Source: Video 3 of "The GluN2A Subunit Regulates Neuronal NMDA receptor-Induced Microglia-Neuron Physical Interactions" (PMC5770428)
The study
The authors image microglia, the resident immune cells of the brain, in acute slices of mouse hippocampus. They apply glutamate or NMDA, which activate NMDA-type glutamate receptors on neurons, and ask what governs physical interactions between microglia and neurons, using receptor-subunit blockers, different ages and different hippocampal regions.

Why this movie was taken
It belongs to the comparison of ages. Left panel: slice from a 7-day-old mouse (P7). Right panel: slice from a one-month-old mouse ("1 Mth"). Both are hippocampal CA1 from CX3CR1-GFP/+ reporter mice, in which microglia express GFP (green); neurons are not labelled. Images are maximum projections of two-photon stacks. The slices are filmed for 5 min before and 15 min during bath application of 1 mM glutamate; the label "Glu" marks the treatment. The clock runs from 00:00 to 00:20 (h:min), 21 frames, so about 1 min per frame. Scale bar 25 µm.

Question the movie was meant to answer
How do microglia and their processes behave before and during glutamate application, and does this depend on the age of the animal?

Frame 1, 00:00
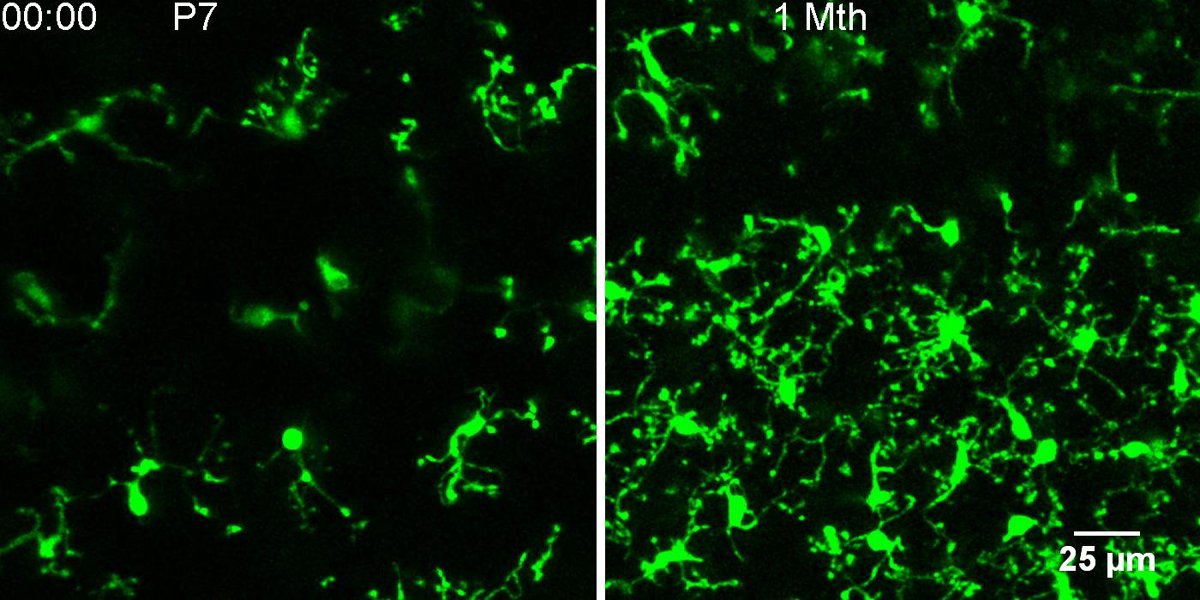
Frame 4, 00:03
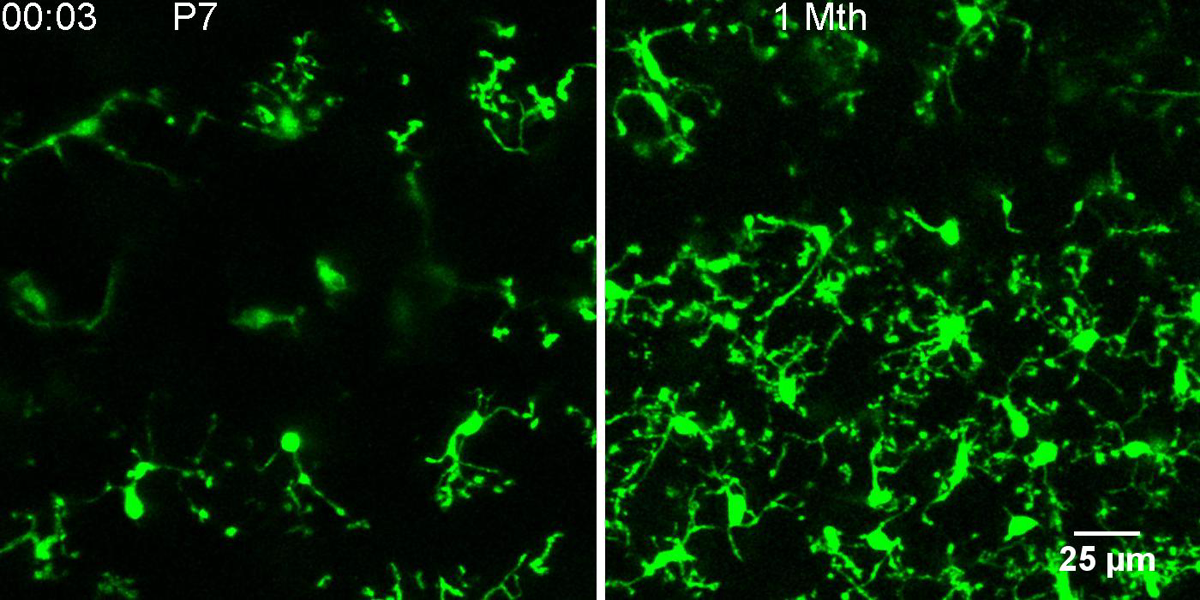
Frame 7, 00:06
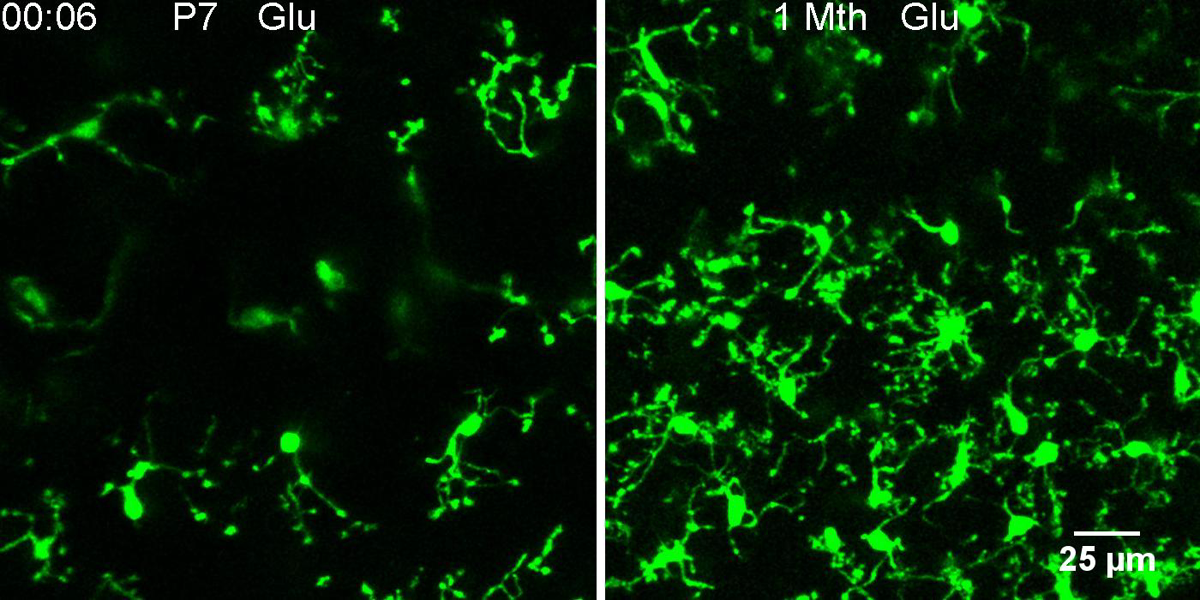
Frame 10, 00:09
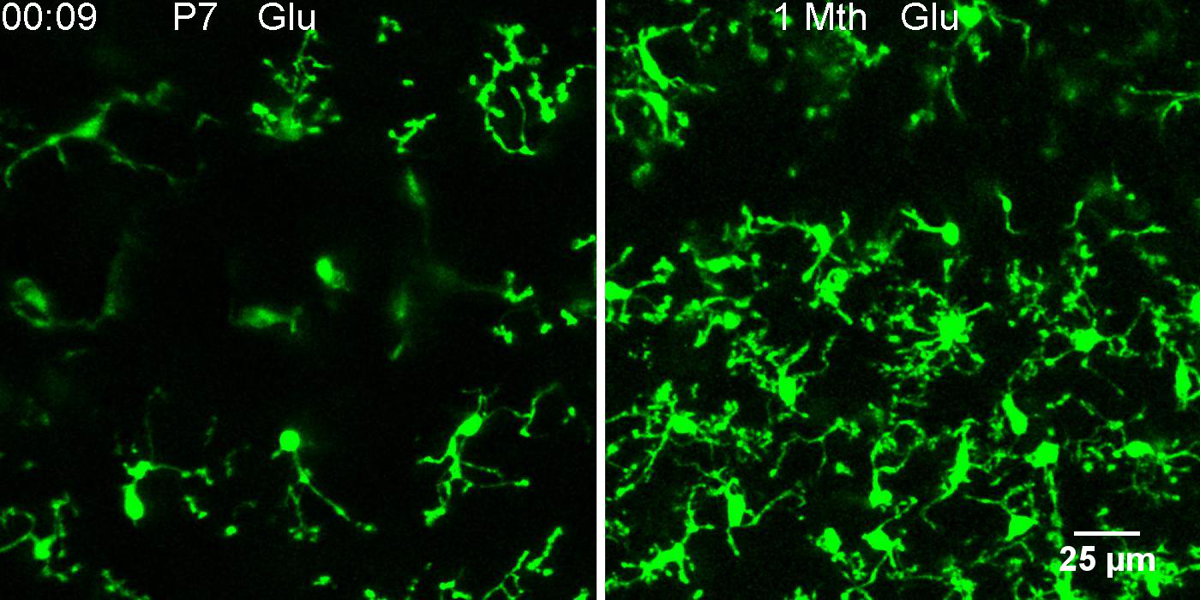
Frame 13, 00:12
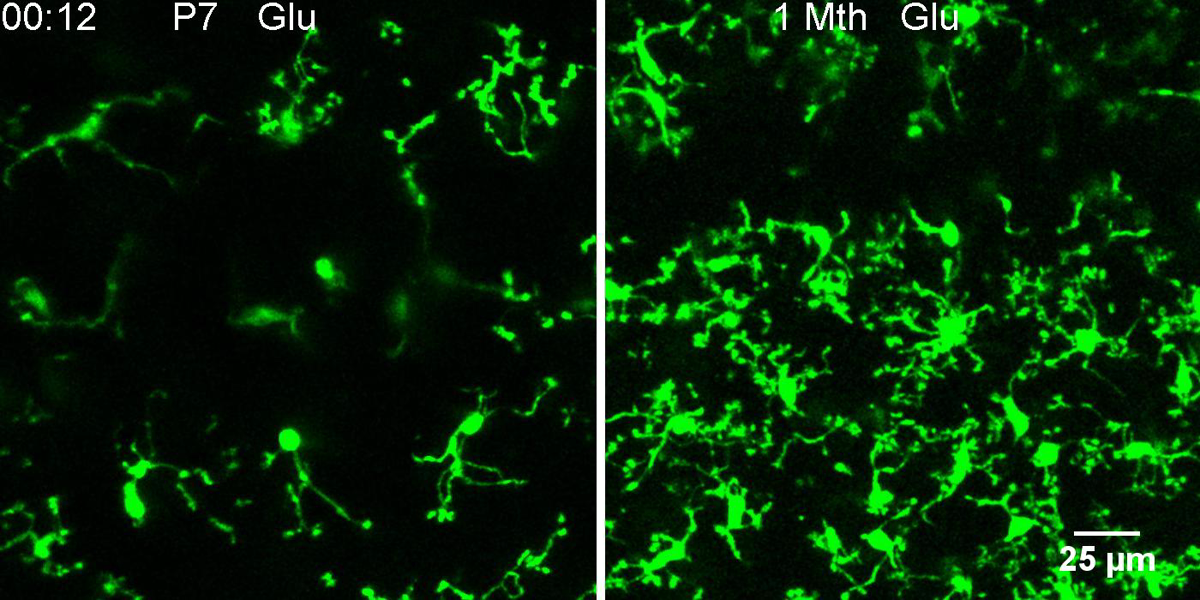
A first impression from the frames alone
Mature microglia may coarsen their arbors before the collective outgrowth. Frames: many cells carry fine, beaded branchlets at 00:00. By about 00:08-00:12 several arbors have fewer fine tips and thicker, smoother branches; the central cell, for example, loses its long thin right-hand branch. From about 00:14 fine bulb-tipped branchlets return in large numbers. Notes 3-5 follow net area, and a shift from fine to thick branches could hide within a nearly flat area. Inference: fine tips may be withdrawn or consolidated first, so that membrane and actin are then available for outgrowth. The coarsening seems to start before the label, so settling after slice transfer, a change of depth or GFP saturation are real alternatives.

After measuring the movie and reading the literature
Apparent branch thickening is mostly image brightening
In one filmed slice from a one-month-old mouse, microglia seem to swap fine twigs for thick branches before glutamate makes them sprout, but the width of unsaturated branches stays about constant, the small loss of twig ends starts before the drug, and much of the thicker look follows a rise in image brightness.

Two tests the claim needs could not be run: there is no vehicle slice and there are no 3D stacks. The repeat test could be run and came out mostly against it: only 1 of 8 other extending mature CA1 panels shows tip loss with thickening just before outgrowth.

The first reader proposed that mature microglia withdraw fine tips and thicken their branches before the outgrowth that glutamate evokes. By eye the network does look smoother around frames 8-12 than at frame 1, and bulb-tipped branchlets multiply from frame 14.

The tip loss is small and early. With segmented area held constant, tips drop to 0.92 of the first two frames before the label, and by a further 0.96 (0.91-1.01) after it. Frames 11-13 equal frames 5-7. A separate count of beads and bulbs shows no dip after the drug before it rises by about 40%. Pixel loss per minute does not rise before outgrowth, though brightening can hide some loss.

Much of the thickening follows brightness. At a fixed grey level, width rises about 13%, while intensity steps up by 7-8% at frame 8 in the network and in the upper band. Gain applied to frame 1 widens branches at fixed threshold and not at fixed area, but accounts for only part of the rise. Half-maximum width at 839 unsaturated sites stays at 5.75-6.0 pixels through frame 13. Three measures point the other way: locally thresholded width rises 7%, mean width including saturated sites about 5%, and bright soma area 11%. These are the measures most exposed to brightening, yet early growth or swelling may add to them. The central cell does not lose a long right-hand branch.

In the other movies, Video 4 right passes the joint test and the ifenprodil slice shows tip loss alone; six extending panels show neither. None of five non-extending panels passes. This leaves a weak, inconsistent trend and no general stage.

The paper neither reports nor plots branch width or tip number; its index is area in the cell-body layer. It describes the delay before extension. Constant extension and retraction, and slice-related simplification over hours, are known.

My reading is ordinary turnover, a slight drift from the start of filming, and brightening of unknown cause. The idea that membrane and actin are freed for outgrowth is untested, since neither was imaged.

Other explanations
Probabilities are for a contribution and can overlap.
1. Small depth shift or tissue swelling (about 35%). For: 0.5-0.8 px blur of frame 1 gives 3-7% fewer tips and 2-5% more width; soma 12 grows from 76 to 248 bright pixels while many others change little; bright soma area +11%. Against: soma-edge sharpness is 59.6-61.7 to frame 12, about 58 only later. Needs z-stacks.
2. Settling of slice or imaging during baseline (about 25%). For: decline starts at frame 1. Against: no common baseline trend in the other panels (0.94-1.08 late/first two frames). Needs a vehicle slice.
3. A true retract-then-regrow stage (about 7%). For: tip minimum at frames 8-10 before outgrowth; Video 4 right passes the joint test, Ifen for tips; 0 of 5 non-extending panels pass. Against: starts before glutamate here; unsaturated widths and bead count flat; absent in 6 of 8 other extending panels. Membrane and actin were not imaged, so the stated mechanism is untested.
4. Fast depolarisation- or purine-driven retraction of tips (about 5%). For: blocking THIK-1 makes microglia retract (PMC5783715). Against: pre-drug start, no rise in measured loss rate. Not tested pharmacologically.

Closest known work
Nearest opened: PMC5770428 (source, same movie): delayed extension measured by area; no coarsening measured. PMC5783715 (passages opened): microglia in hippocampal slices constantly extend and retract; blocking THIK-1 reduces ramification; says slicing does not activate microglia for at least 4 h. Same: slice ramification change; differs: drug block, not a stage before glutamate outgrowth. PMC11604457 (passages opened): CA1 microglia in slices lose branches and slow after 4 h; differs: hours, no glutamate. PMC4881984: abstract only, not opened. Earlier NMDA-outgrowth papers (source refs 17, 18, 26) were searched and not retrieved, so an early retraction described there is not excluded. Left as new: nothing established; only a weak pre-drug tip drift in one slice.

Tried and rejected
Fixed-threshold width: shows thickening but moves with gain. Local-background threshold: supports the claim's direction, also grows with brightness and area. Minimum-window dips: NVP 0.88 and NMDA dentate gyrus (DG) 0.89 looked as large as the main panel, but picking the minimum favours dips; with a common window they are 0.94 and 0.95 with intervals including 1, so I no longer use them as matched counter-examples. First-frame comparison within baseline: Video 6 CA1 lower part also widens before the drug (1.041 [1.007-1.082]) with no significant tip loss. Positive controls on frame 1: opening and dilation move fixed-area width by 8-32%, so a coarsening of that size would be seen; changes below about 3% would not be. XY drift below 1 px in the one-month panel; no repeated frames.

